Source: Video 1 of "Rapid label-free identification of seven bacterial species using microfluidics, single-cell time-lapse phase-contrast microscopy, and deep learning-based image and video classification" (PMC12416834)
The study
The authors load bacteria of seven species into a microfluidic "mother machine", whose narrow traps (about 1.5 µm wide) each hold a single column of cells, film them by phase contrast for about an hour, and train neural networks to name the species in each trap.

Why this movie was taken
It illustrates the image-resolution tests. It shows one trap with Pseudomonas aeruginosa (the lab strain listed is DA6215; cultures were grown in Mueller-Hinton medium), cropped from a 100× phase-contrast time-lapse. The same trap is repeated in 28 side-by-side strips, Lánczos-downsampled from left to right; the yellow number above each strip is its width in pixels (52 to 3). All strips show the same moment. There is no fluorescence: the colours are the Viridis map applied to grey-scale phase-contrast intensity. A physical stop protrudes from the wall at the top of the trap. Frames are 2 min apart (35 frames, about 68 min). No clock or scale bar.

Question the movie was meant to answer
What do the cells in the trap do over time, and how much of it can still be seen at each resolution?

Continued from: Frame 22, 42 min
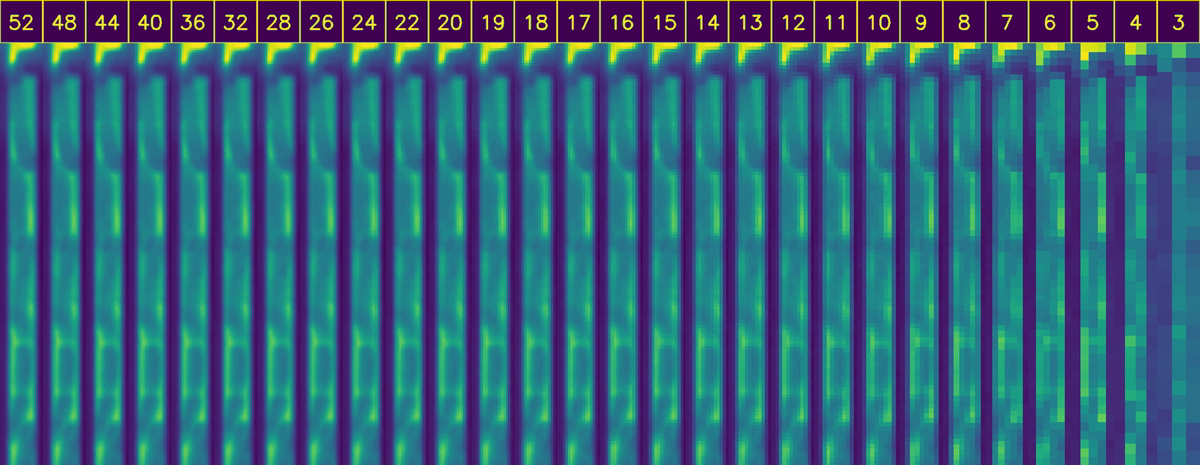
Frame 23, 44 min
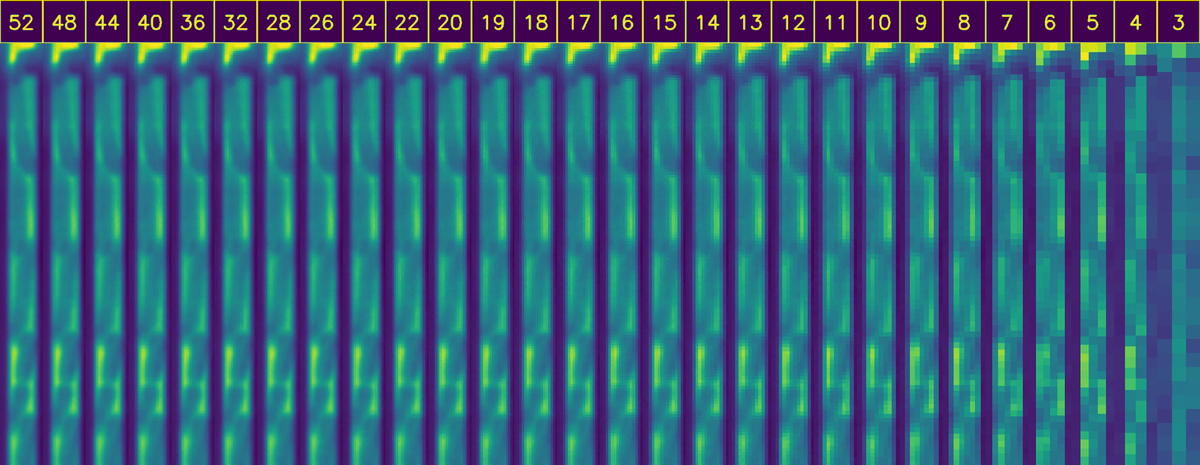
The middle pair of sisters has abruptly come apart. Their shared line stayed square for more than half an hour, but within 2 min it became a slanted contact, with medium beside the inner sister at one wall and beside the outer sister at the other. The last shared wall was probably cut, letting the poles slip sideways under axial load, as in the inner pair. A hinge could remain.

The cells beyond the break moved back toward it: the outer sister's new line and the slanted contact beyond her both shifted toward the stop, by about 2–3% of the column's length. On the stop side, the contact between the two pairs only advanced at its ordinary pace, and the innermost cell kept elongating. The column therefore shortened despite continuing growth, probably because the new poles slid into overlap and relieved compression built up against neighbours out of view. The inner pair recoiled in the same way as it slipped at 38 min, so yielding at a fresh division may be a general way for the column to shed load.

The outer sister's line persists, but its daughters remain close. The middle pair's offset is readable as blocks at 4–5 pixels, but not at 3.

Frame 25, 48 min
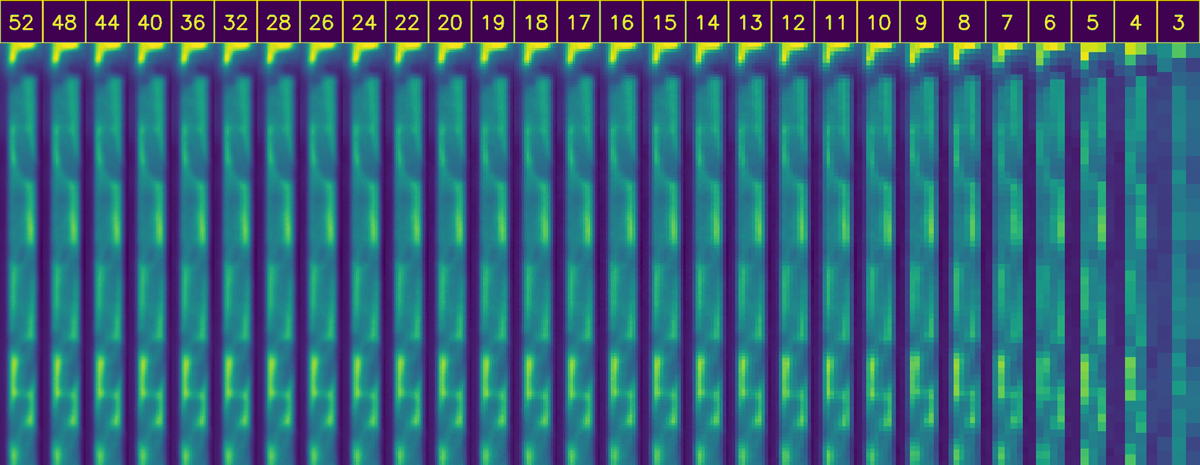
The cells have resumed pushing one another out of the trap after the middle sisters' break, so the column's shortening at 44 min was a brief mechanical adjustment rather than an arrest of growth. Every contact moved toward the free side, more the farther it lay from the stop, with somewhat more movement after 46 min. Length up to the outer slanted contact rose just under 4% in 4 min, an apparent doubling time of about 75 min. This underestimates growth: the innermost cell alone lengthened by about 6% in the same time, its pole sliding on past its sister.

The middle sisters did not realign: their contact stays slanted, with medium offset on opposite walls. This strengthens the case that they are separate, though a hinge is not excluded. The outer sister's newer line remains square and complete, so its daughters may still be joined.

A very faint line is becoming visible near midlength in the innermost cell, possibly an early septum. It is too weak to call a division and cannot be followed in the coarsest strips.

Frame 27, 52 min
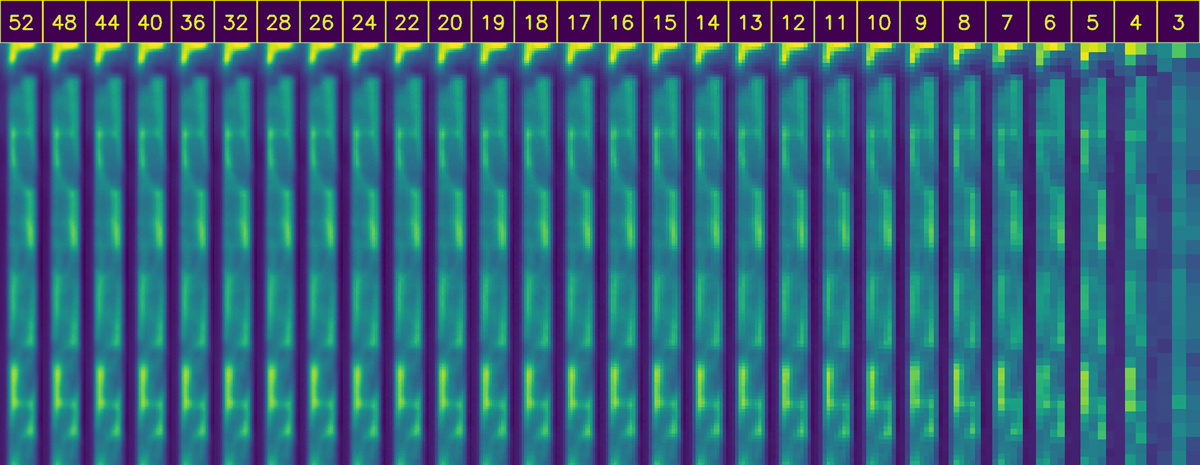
The innermost cell is probably entering its next division. The line I called very faint at 48 min now crosses near its midlength, with medium brightening at one wall, as an ingrowing septum with a shallow constriction would look. Medium does not separate the halves. This cell's parent showed a line of similar strength at about 18–20 min, so septa recur here roughly every 30–35 min. The cell's own length since it parted from its sister gives a doubling time near 40 min. Either way, the 75 min from column length is much too slow.

The column shows the same mismatch: it gained only about 3% in 4 min, at a steady pace. The innermost cell lengthened by roughly 8%, yet the contact with its sister advanced more than the far end of the sister's wedge, which shortened. Its pole is probably sliding farther alongside the sister, hiding growth. Cells beyond were mostly carried outward.

The middle sisters' contact stays slanted, and the outer sister's square line has not opened. The innermost line leaves a brighter block at 5 pixels, but nothing reliable at 3.

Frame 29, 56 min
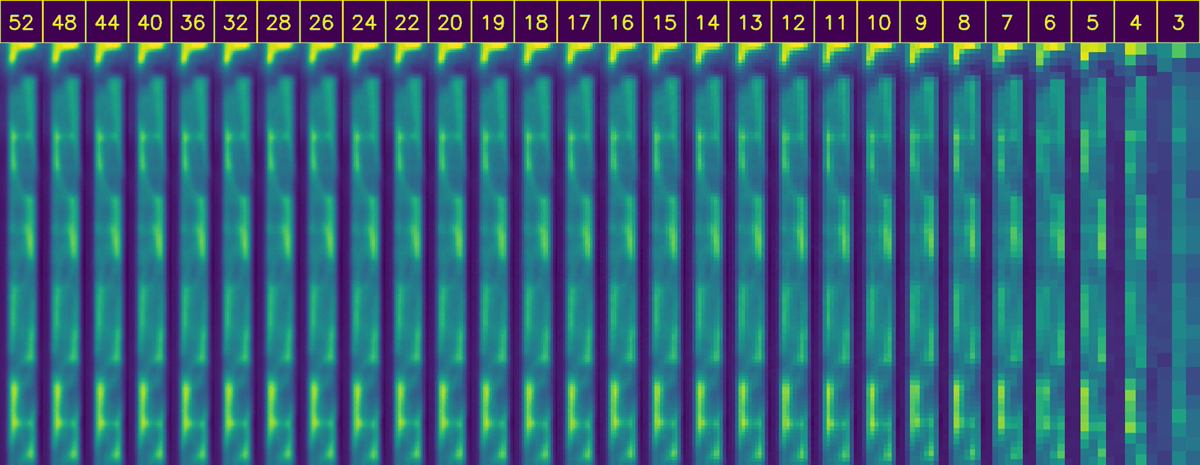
The outer sister of the innermost pair now also appears to be starting a septum, trailing its sister by roughly 8 min. By 56 min a faint line crosses near its midlength, level with a break in brightness along the wedge of medium, as a shallow constriction would give; at 52 min it was barely visible. The innermost cell's own line is slightly clearer, but neither cell has divided. Sisters born together often reach septation at similar times, and the two lines together put this pair's cycle at roughly 30–40 min.

Elongation has picked up. The column out to the far square line gained about 6% in 4 min, more of it after 54 min, and displacement rose roughly in proportion to distance from the stop. All the cells are therefore probably still inserting wall. The implied doubling time, near 50 min, is closer to the septum timing, so the slower earlier rate was probably partly mechanical.

The middle sisters' contact stays slanted, and the outer square line has not opened. The new line is unreadable in the coarsest strips.

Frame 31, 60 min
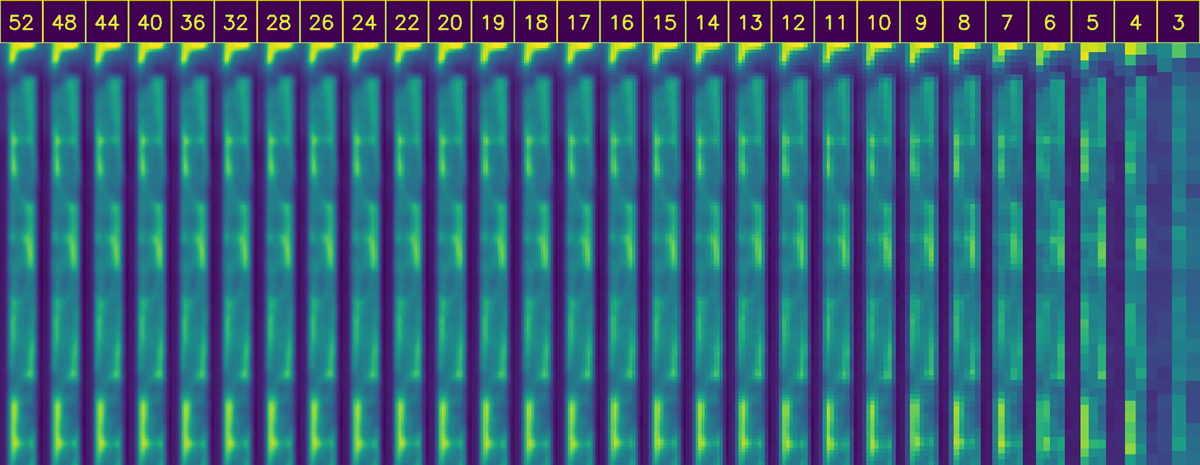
The outer sister of the innermost pair is continuing toward division. The line near its midlength, faint at 56 min, is a clearer band by 60 min and meets a kink in the wedge of medium, as an ingrowing septum with a shallow constriction would. The innermost cell's line also persists and crosses fully. Neither opens into medium, so both cells are probably still undivided.

The column keeps elongating: out to the far square line it gained about 5–6% in 4 min, again implying doubling near 50 min. About two-thirds of the outward movement came after 58 min, and it still increased away from the stop.

The inner cell of the middle pair lengthened by about 7% but shows no clear septum, although its sister had one by 42 min. The sister synchrony I noted at 56 min therefore does not extend to this pair, unless tilt hides a septum. The far square line remains unopened as it approaches the edge of view.

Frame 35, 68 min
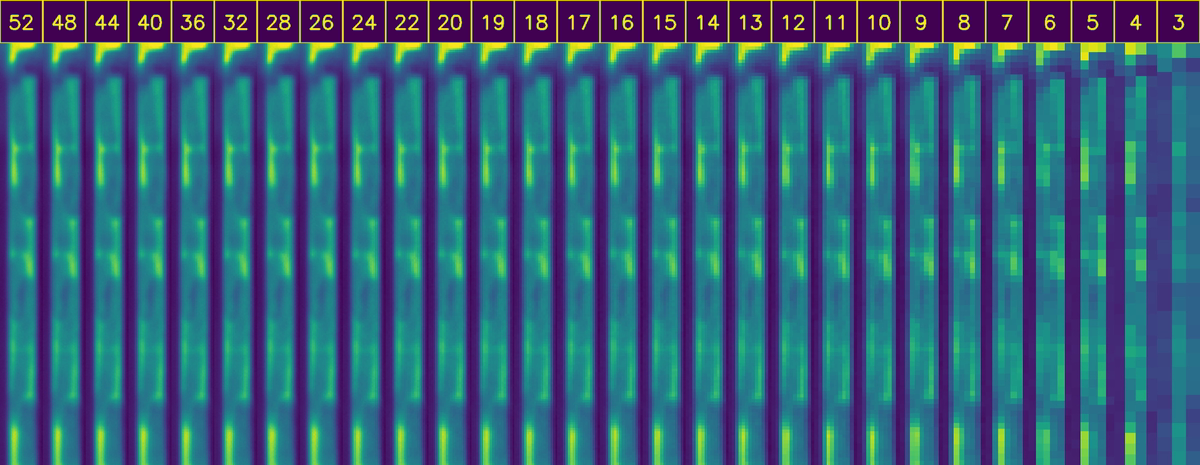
The inner cell of the middle pair is probably starting its own septum. A faint line forms near its midlength from about 64 min and by 68 min crosses most of the cell, with medium brightening at the wall. Its sister showed one of similar strength at about 36 min, so these sisters differ by roughly 30 min in septation, unlike the more closely matched innermost pair. In both of those inner cells the lines sharpen, but none opens into medium, so division is not yet proven.

The cells keep pushing outward unevenly, nearly pausing between 64 and 66 min, then catching up. The innermost cell's septum advanced evenly throughout, so its growth did not pause; the cells beyond it stuck and slipped. Length to the outer sister's line rose about 11% in 8 min, doubling near 50–55 min, while the region from there to the slanted contact hardly lengthened. The dark patch between the two pairs shows why: the poles there slid farther alongside each other, their overlap growing from about a fifth to nearly a third of the innermost cell's length. The far square line left view unopened, so that division's outcome is unknown.

The innermost line leaves bright blocks at 4–5 pixels; the new line is lost there, and nothing internal is reliable at 3.

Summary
*Pseudomonas aeruginosa* rods probably insert new wall along their length, form a septum at midcell and split. With one end blocked by the stop, growth pushes the column toward the free side. Boundaries generally moved more the farther they lay from the stop, so growth was distributed, and the outermost pole left view by about 14 min.

Faint midlength breaks marked both inner rods from the start; the middle rod's was a strong line by 8 min, the innermost's by about 22 min. The innermost sisters shifted from square to stepped contact at 34–36 min and slid past each other by 42 min; the middle sisters broke alignment abruptly at 42–44 min. Both slips made part of the column recoil toward the stop, at 38 and 44 min. A second round of probable septa followed: in the outer middle sister from 36 to 42 min, the two innermost sisters by about 50–60 min, and the inner middle sister by 64–68 min. None of these was seen to open. Apparent doubling of the column slowed from 30–40 min early to mostly 50–60 min, and about 75 min after the middle sisters slipped. The innermost cell's own length doubled in about 40–45 min, so overlapping poles hid growth. Cultures in rich LB medium double in 30–34 min [PMC10134858].

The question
The movie answers this partly. It shows clearly that cells elongate, push outward and form successive midcell lines (0, 12, 28, 48 and 68 min). Whether septa are complete stays uncertain without a membrane marker; the sideways shifts at 34–36 and 44 min are the best evidence of separation.

Slanted contacts and wedges of medium read well to about 10 pixels. Established lines remain as brighter blocks down to 5 pixels and mostly to 4, if one knows where to look; faint new septa are lost earlier. At 3 pixels a line shows in only about half to two-thirds of frames, so only the initial advance of the free end can be followed. One trap cannot show which resolution suffices to identify species. In an earlier four-species study, networks given whole time-lapses still named about 98.7% of traps correctly at 3 pixels wide [PMC10681317], so readable septa are probably not needed.

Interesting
1. Separation lagged the strong division line by about 36 min in the middle pair but only about 12 min in the innermost. Septal wall cutting may vary, or neighbours may hold finished sisters square. The difference in visible timing is fairly certain, though tilt affects when a line looks strong; its cause is not known. Test: membrane dye plus photobleaching of cytoplasmic GFP, in wild type and septal amidase mutants.

2. Cells recoiled toward the stop as each pair of sisters slipped, at 38 and 44 min, while the innermost cell kept elongating. The *E. coli* movie of the same study shows a similar recoil as its innermost sisters slip at 42–44 min. The column may store compression that a fresh division releases, although a pressure change in the chip is not excluded. Overlap between the two pairs then grew to nearly a third of a cell length by 68 min. Moderately sure. Test: segment single cells with a membrane marker in traps of different widths and lengths, with and without neighbours beyond, recording pressure.

3. The middle sisters reached visible septation about 30 min apart, the innermost pair within about 8 min. Unequal birth size or inherited pole differences could explain this; tilt could also hide a septum. Low confidence from two pairs. Test: track FtsZ, birth length and pole age across many traps.

